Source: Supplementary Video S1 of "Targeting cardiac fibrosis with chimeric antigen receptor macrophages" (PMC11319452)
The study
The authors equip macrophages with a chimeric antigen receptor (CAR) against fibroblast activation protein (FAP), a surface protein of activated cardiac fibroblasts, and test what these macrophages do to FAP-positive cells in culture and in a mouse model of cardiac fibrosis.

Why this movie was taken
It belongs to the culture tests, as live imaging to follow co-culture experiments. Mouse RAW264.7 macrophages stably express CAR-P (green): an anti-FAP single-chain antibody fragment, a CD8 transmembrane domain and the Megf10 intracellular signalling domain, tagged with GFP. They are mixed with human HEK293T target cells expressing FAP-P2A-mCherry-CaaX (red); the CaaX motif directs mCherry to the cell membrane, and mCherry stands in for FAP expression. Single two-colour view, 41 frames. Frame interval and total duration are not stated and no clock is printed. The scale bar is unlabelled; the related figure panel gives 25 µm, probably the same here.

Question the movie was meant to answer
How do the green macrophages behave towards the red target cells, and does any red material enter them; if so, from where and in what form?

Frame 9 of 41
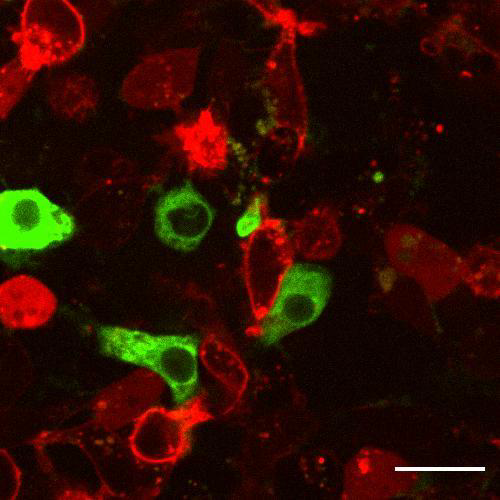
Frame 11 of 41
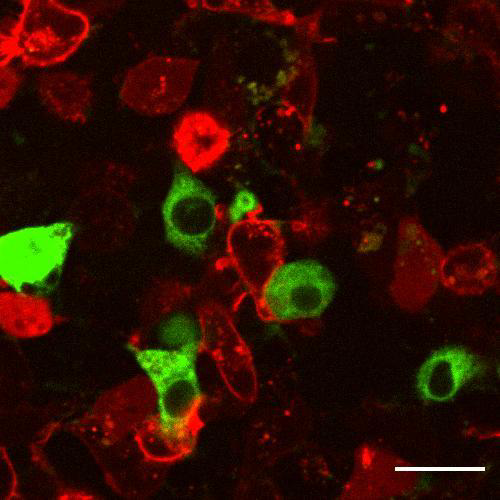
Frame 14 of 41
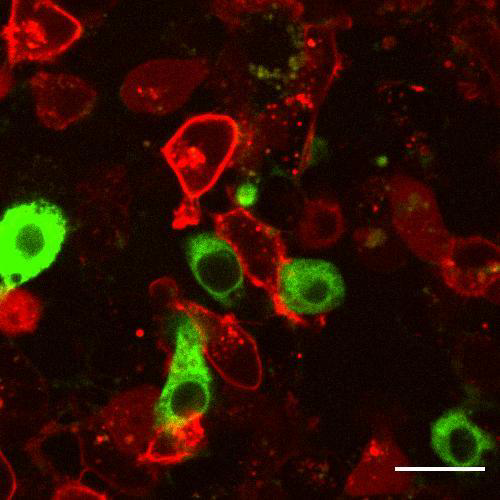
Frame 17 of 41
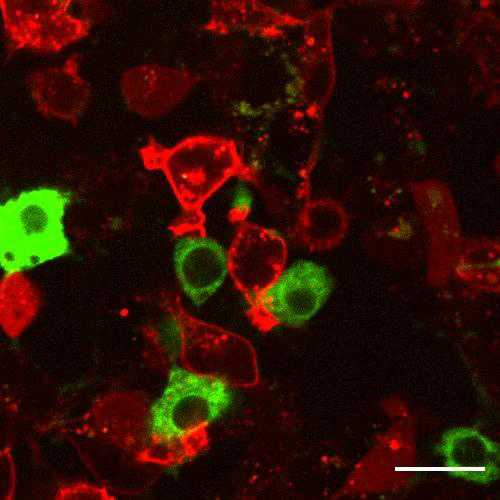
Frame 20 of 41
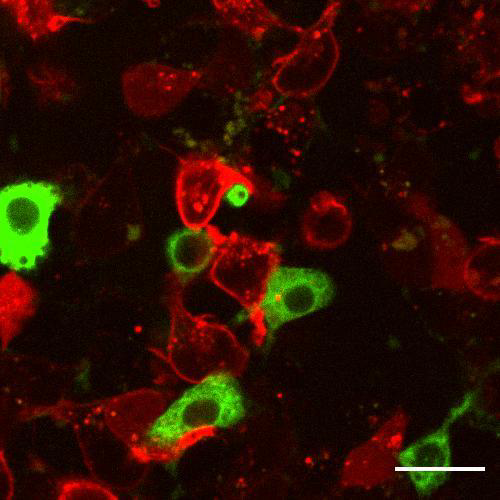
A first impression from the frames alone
Target membrane, rather than CAR, is heaped up at macrophage contacts. Seen: in three separate target-macrophage pairs the densest mCherry-CaaX lies on the face against the macrophage, as a band, a folded mass or a thick ruffled plate, while CAR-P-GFP shows no matching enrichment there. Target-target borders, such as elongated target against its smooth neighbour, stay thin lines. The smooth neighbour against the same macrophage (31-36) lacks a heap, so contact alone is not enough. Inference: the macrophage pulls target membrane into folds, or the target actively ruffles and retrieves membrane at the contact. Such folds could be what gets nibbled, or a defence against it.

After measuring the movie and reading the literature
Red clumps face some macrophages, not all
Dense red material is measurably gathered at only 1 of 6 target-macrophage contacts in this movie, and there it appears late and looks, at least partly, like granules inside the target plus fine strands rather than only heaped-up surface membrane.

What cannot be tested comes first: there is no CAR-negative movie, z-stack or organelle marker, so cause, dependence on CAR and optical stacking stay open.

The first reader saw target membrane heaped where three targets pressed on CAR-P macrophages. Dense red is really there by eye, but measured enrichment is clear in 1 of 6 target-macrophage pairs, and late. I summed red across the rim at contacts and free edges. The elongated target against its right-hand macrophage goes from 0.70 of free rim (frames 1-11) to 0.96 (12-21) to 1.49 (22-30, brightest points threefold over-represented, outside the shuffle range; window chosen after viewing). In 22-30 its face against a second CAR-P macrophage is 0.61-0.91, dimmer in 9 of 9 frames. The smooth neighbour shows no clear enrichment against either macrophage (0.80, 0.96). The spiky target stays inside its null, and the lower target cannot be measured once its bands are strongest. So contact with a CAR-P macrophage is not sufficient.

Several measurements lean the other way. Near-macrophage membrane is thicker in 29 of 41 frames, though the pooled value only reaches the edge of the null; patches touching macrophages are larger. The elongated target is also brighter beside a small green body in 11 of 13 frames. Video S2 shows the reverse of the rule, with confounds. Green at red-flanked rims is slightly raised in 24 of 33 frames, so the claim that CAR is not enriched is unsupported, though GFP filling the cell hides surface receptor.

In the elongated target, the dense red is centred 3-5 µm from the macrophage edge in 11 frames. Distance alone does not place it inside, but at frame 27 a separate thin membrane lies between granules and macrophage, and at 33-35 strands bridge the cells. Frames 28 and 36 do have dense material at the interface. In one event a ruffled tip (12-18) precedes a granule inside the macrophage (19-22). Free-edge ruffles occur on the spiky cell. The lower target's ring collapses as the macrophage moves across it, so overlap is likely.

The paper shows this nibbling in Fig. 1d and counts vesicles with controls in 1c, but does not report contact accumulation. Nearest in print are RAW264.7 cells nibbling rituximab-coated cells, with target antigen concentrated at the contact and the driver unresolved. Target-side granules are known for lymphocyte attack. What remains new is one cell, in one plane: a lead only.

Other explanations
Probabilities are for separate statements and overlap.
1. Macrophage pulls target membrane into folds (first reader), as main cause: about 25%. For: strands, tip before a bite (1 event), late enrichment (1 of 6 pairs). Against: thin contact with the same macrophage in frames 1-11, none on average with a second CAR-P macrophage, folds on free edges.
2. Active target response (retrieval or granule repositioning): about 10%. For: the red mass points away from the macrophage in 10 of 10 measured frames 1-11 and towards it in 12 of 13 measured frames 13-26 and 3 of 3 in 34-36. Against: only 4 of 6 in 27-33; the mass includes rim and neighbours intrude; contact existed long before; other cells have internal clusters; 1 cell.
3. Tilted or stacked membrane: about 50% as main cause for the lower target (its ring collapses as the macrophage moves over it; red/green overlap at 10-17); less for the elongated one, where granules and strands resolve. Needs z-stacks.
4. No general rule across the movie: about 65%. For: 5 of 6 pairs not clearly enriched, S2 reversed. Against: 29 of 41 frames near>far in S1.
5. Green bleed-through: rejected; heap red far exceeds the leaked level.

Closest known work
Nearest: PMC3022012 (opened, passages), RAW264.7 cells nibbling rituximab-coated Ramos cells. Same: macrophage line, target material concentrated at the contact, protrusions captured, puncta inside within minutes, driver left open by the authors. Differs: antibody/CD20 enrichment and Fc receptor. Left as new: only a CaaX membrane label with a CAR, and possible internal granules at the contact, in one cell.
PMC6008046 (opened, passages): CAR-P Megf10 macrophages bite mCherry-CAAX Raji cells; no target heaping in passages read.
PMC12716991 (opened, passages): target tension and interface deformation govern nibbling.
PMC11458426 (opened, passages): multivesicular bodies gather on the tumour side of NK contacts. PMC4785227 (opened, passages): melanoma late endosomes/lysosomes relocate to CTL contacts. Both resemble the granule reading, with lymphocytes.
PMC13079925 (opened, passages): nibbling by border cells; no folds reported there.
PMC12358872 (not opened; abstract opening): target actin and ligands at NK contacts.

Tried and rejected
Movie-wide thick-membrane test: weakly for the finding in S1, reversed in S2, confounded in S2; used against a rule only. Direction of the red mass: unstable from frame 24; a lead only. Watershed failed or was unreliable at some cell-frames (10, 31, 34, 36, 41; excluded), cannot outline the lower target after 10, and cuts into the granule mass at 31-36. Macrophage class labels are wrong for the neighbour at 33-37 (it is the right-hand one) and mixed for the elongated target at 31-36, so those elongated-target rows were not used. Granule auto-count catches edge overlap; not used as a bite count. GFP rim at 37-41 dropped because macrophage masks merge. My first draft wrongly quoted 0.91 as the second-macrophage ratio for 22-30 (it is for 12-30) and left out the small green body, the 29/41 count and the slight GFP rise; corrected here.

